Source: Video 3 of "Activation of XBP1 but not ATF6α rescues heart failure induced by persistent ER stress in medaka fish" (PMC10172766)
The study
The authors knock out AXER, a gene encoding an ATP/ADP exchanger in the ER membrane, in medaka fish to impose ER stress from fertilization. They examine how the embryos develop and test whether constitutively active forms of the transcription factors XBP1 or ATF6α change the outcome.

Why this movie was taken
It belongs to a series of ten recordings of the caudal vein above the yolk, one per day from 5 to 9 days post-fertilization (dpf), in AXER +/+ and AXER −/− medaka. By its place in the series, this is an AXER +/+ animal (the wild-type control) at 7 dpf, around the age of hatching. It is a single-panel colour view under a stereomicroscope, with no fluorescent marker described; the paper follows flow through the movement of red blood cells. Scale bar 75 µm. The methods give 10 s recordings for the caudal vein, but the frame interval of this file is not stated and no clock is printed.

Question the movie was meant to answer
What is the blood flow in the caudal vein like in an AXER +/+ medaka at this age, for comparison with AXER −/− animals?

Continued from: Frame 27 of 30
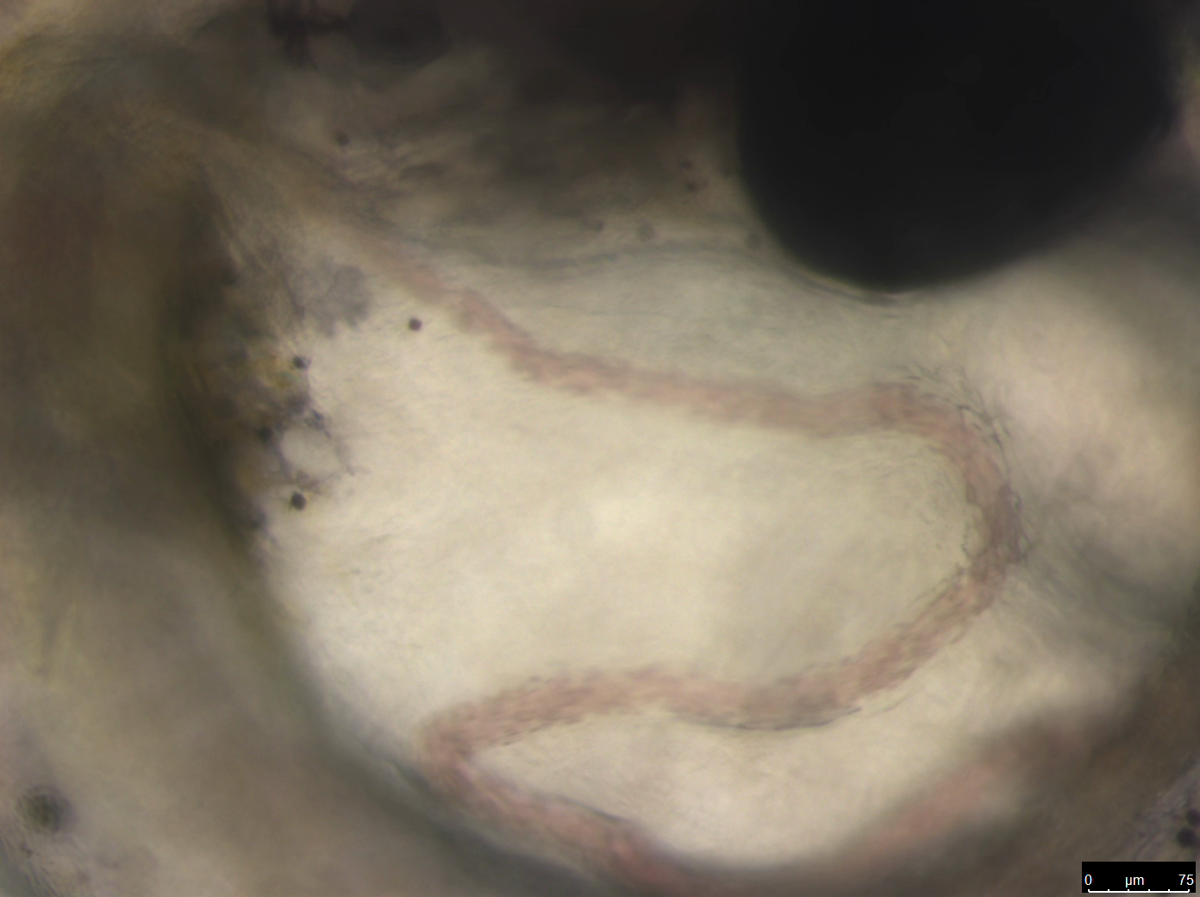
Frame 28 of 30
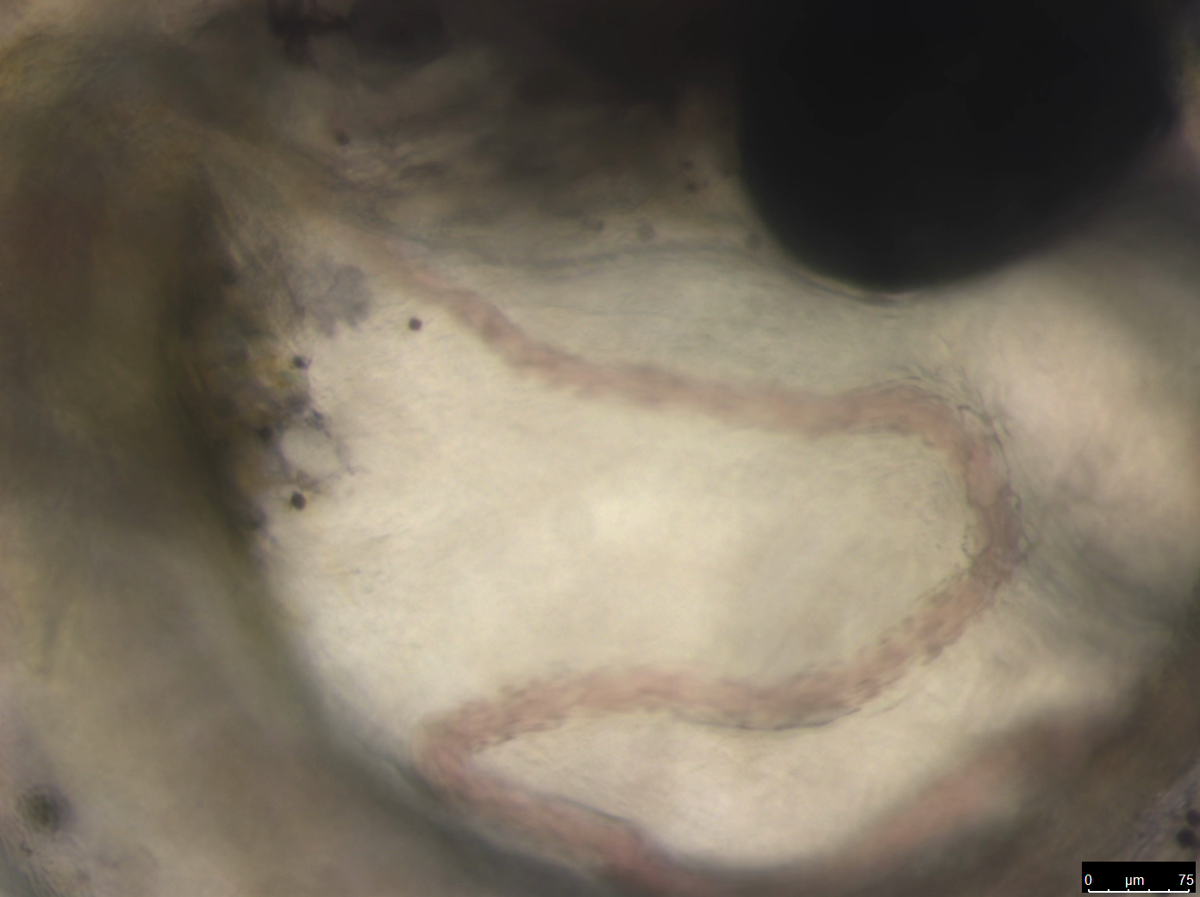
Erythrocytes keep streaming through the open vein and begin to quicken, advancing about 50 µm in this step after about 40 µm in the one before. Between the sharp turn and the dip, the separate cells of the previous frame merge into smoother streaks along the axis, as faster travel would produce. Upstream of the dip, the band stays ragged with separately visible cells. More of these cells now lie in its outer fringe, so the stream there has spread slightly outward and the pale strip has not widened. The overall difference in texture between the two stretches is small, and uneven packing is enough to explain why only one of them looks smoother.

In the upper limb, cells form a smoother column, but it remains narrow and bent at the upstream bend. The narrowing there has outlasted one frame this time, consistent with a local effect of vessel shape, although the unseen wall leaves calibre uncertain.

The wall line under the dip stays in place and no cells pool. Flow continues without visible stasis.

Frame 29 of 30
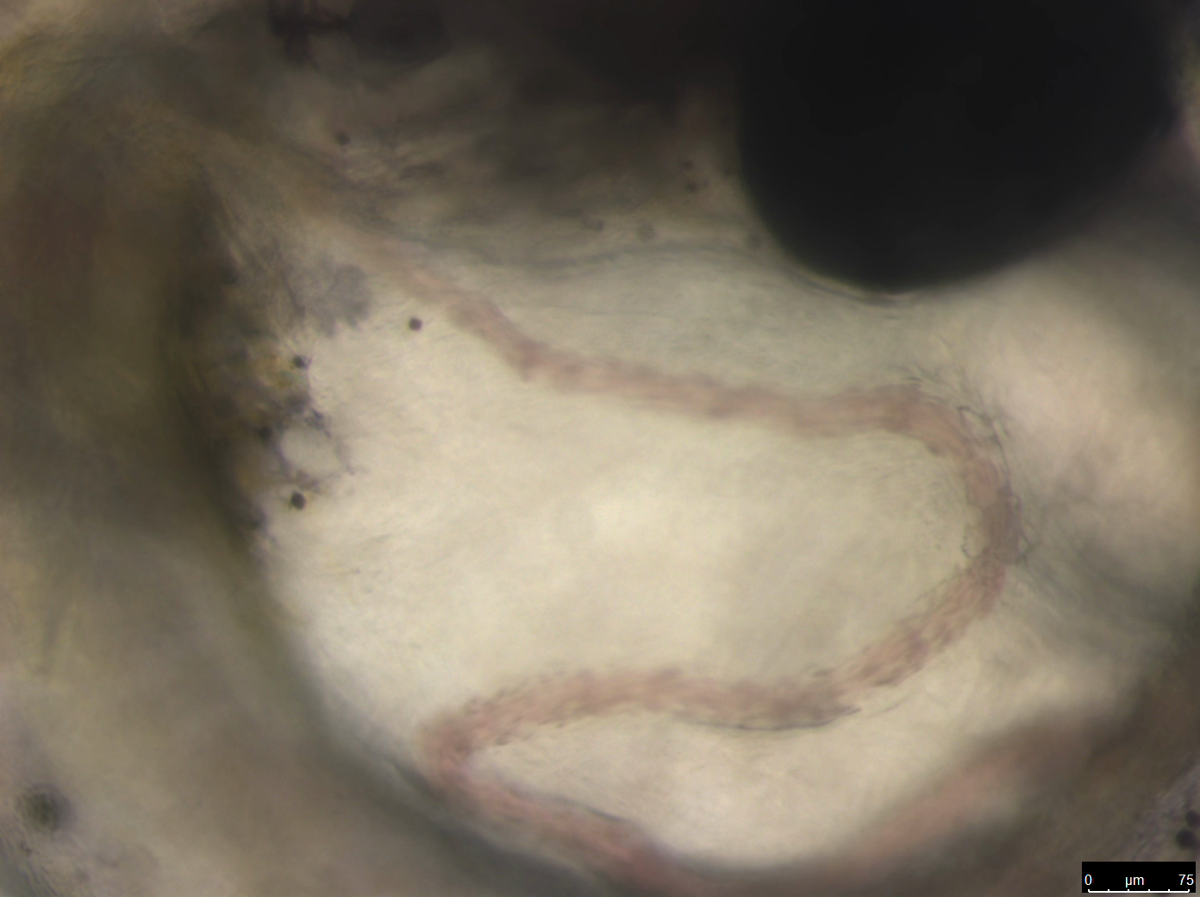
Erythrocytes race through the vein in one of the longest steps of the recording, about 60 µm in the upper limb and well above average in the lower, yet both limbs become patchier. In the lower limb, the streaks between the sharp turn and the dip roughen, with short cells projecting from the inner edge. Slower flow cannot explain this, so a patchier stretch of blood is more likely, and texture alone is an unreliable guide to speed. A fast step here also keeps the recurrence of about four frames seen in earlier fast phases.

The step at the dip's upstream end is back: cells bunch over the wall line, next to an abruptly narrower, ragged band. Its repeated return at one spot, while the wall line holds still, favours vessel shape acting on passing clusters. Cells also form a small step on the inner edge at the upper limb's upstream bend, as at frame 15.

Nothing stalls or pools, consistent with sustained wild-type flow.

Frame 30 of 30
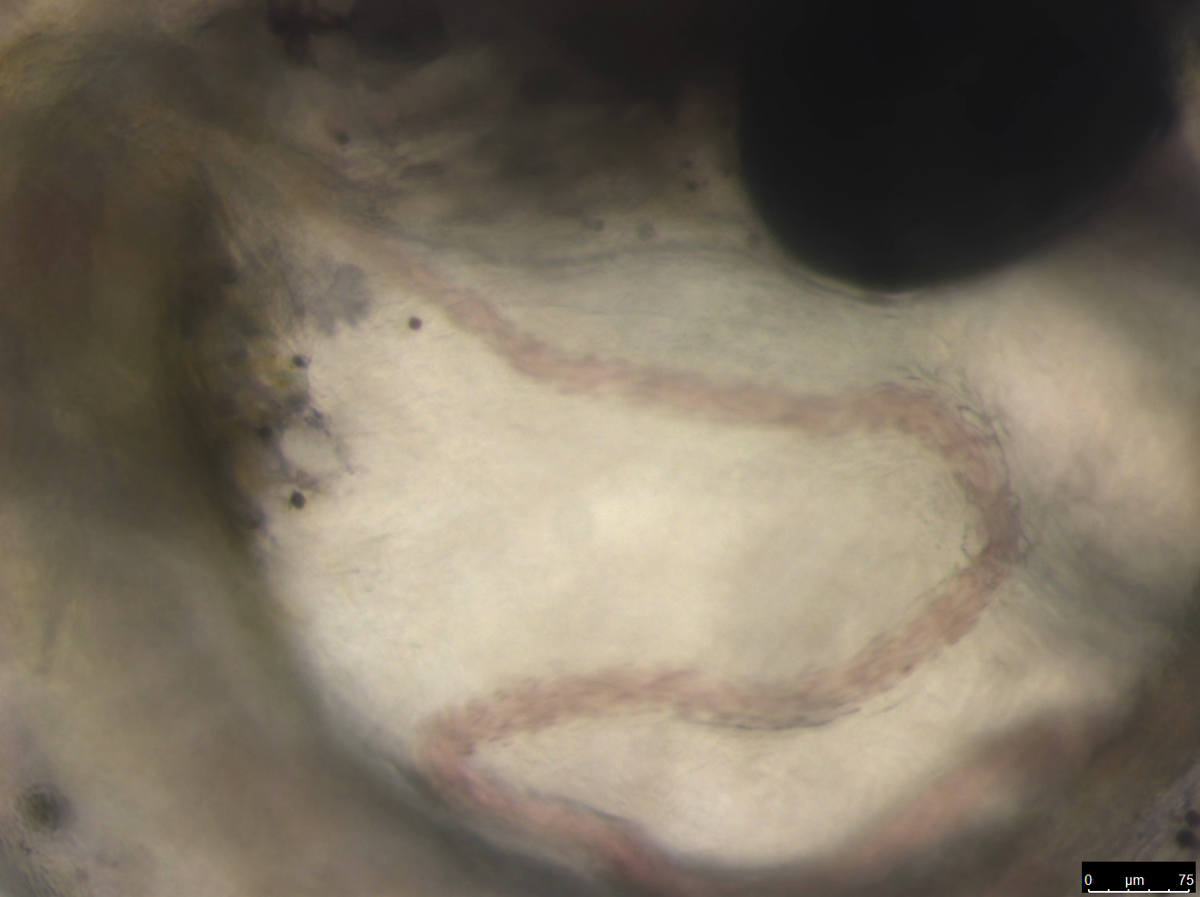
Erythrocytes keep streaming to the end of the recording, still from the body-side limb toward the sharp turn, and ease off to about 50 µm in this last step after about 60 µm before it. Both limbs look slightly smoother: in the upper limb the small step at the upstream bend clears, and in the lower limb the abrupt narrowing at the dip's upstream end fills into a continuous band. Because the stream did not quicken, more evenly packed blood arriving from upstream is the likelier cause.

Across the movie, this wild-type vein stays open and perfused, with no visible stasis, reversal, clot or pooling. Cell groups advance about 46 µm per frame on average, in every step in the same direction, and those in mid-stream travel farther than those along the edges, as in sheared flow through an unobstructed tube. The pace rises and falls about every four frames, probably with the heartbeat, most clearly in the upper limb. Speed and beat rate in absolute units need the frame interval, but distance per frame already gives a baseline against which even moderate slowing in AXER −/− animals could be judged.

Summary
In medaka embryos, the heartbeat drives blood returning from the tail across the yolk to the heart. In this wild-type animal at 7 dpf, erythrocytes, visible through their haemoglobin, fill a looping vein roughly 35-40 µm across from frame 1. From frame 1 to frame 30 they stream in one direction: along the upper limb from its end beside the embryo's body, around the wide bend, down the lower limb, and through the sharp turn into the segment along the yolk margin. Cell groups advance about 46 µm per frame, farther in the slightly narrower upper limb (about 51 µm) than in the lower (about 42 µm), as continuity in one vein predicts, and farther in mid-stream than along the edges. The pace varies: in the upper limb, steps range from about 40 to 60 µm, with short ones about every four frames (for example at frames 10-11, 14-15 and 26-27), probably the heartbeat. Texture follows speed only loosely. Both limbs became patchier during one of the fastest steps (frames 28-29), so uneven packing also matters. The wall line under the dip stays still throughout.

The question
The movie answers the question well in relative terms. This AXER +/+ vein is open, well stocked with erythrocytes and perfused throughout, with steady forward flow in every step and no visible stasis, reversal, clot or pooled blood. The frame interval is not stated, so absolute speed is open: about 0.14 mm/s if the file spans 10 s, faster if it is shorter. Distance per frame still serves as a baseline. The AXER +/+ recording one day earlier in the series gives about 41 µm per frame. The AXER −/− recording which by its place is at 7 dpf gives only about 3 µm, and the last AXER −/− recording, at 9 dpf, shows no consistent movement. If the recordings share one interval, flow in the mutant at this age is slowed more than tenfold. Each recording is one animal at one time, and the cause of slowing (heart, vessel or blood) is not shown.

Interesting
1. The pace of flow rises and falls about every four frames, clearly in the upper limb but not reliably in the lower. I am moderately confident that this is the heartbeat. At 160-175 beats per minute, known for medaka around hatching at 28 °C [PMC7005164], it would make frames about a tenth of a second apart. If the file spans 10 s, the cycle would instead be an aliased beat. Recording the heart and vein together at 100 or more frames per second would settle it.

2. Erythrocytes repeatedly bunch at the upper limb's upstream bend (frames 11, 15, 23 and 29) and then move on. Local vessel shape probably draws cells to one side, acting on uneven supply. I am fairly confident that the bunching recurs, less so of its cause. Labelled endothelium would show whether the calibre changes.

3. A pale strip beside the lower limb, upstream of the dip, stays largely free of erythrocytes throughout; only a fringe a few micrometres wide varies. It may be a plasma layer or tissue outside the vein. I am confident that cells stay out of most of it, but not of what it is. A plasma dye would decide. A greyish patch over the dip is also stationary, perhaps a pigment cell, and may exaggerate the step seen there.

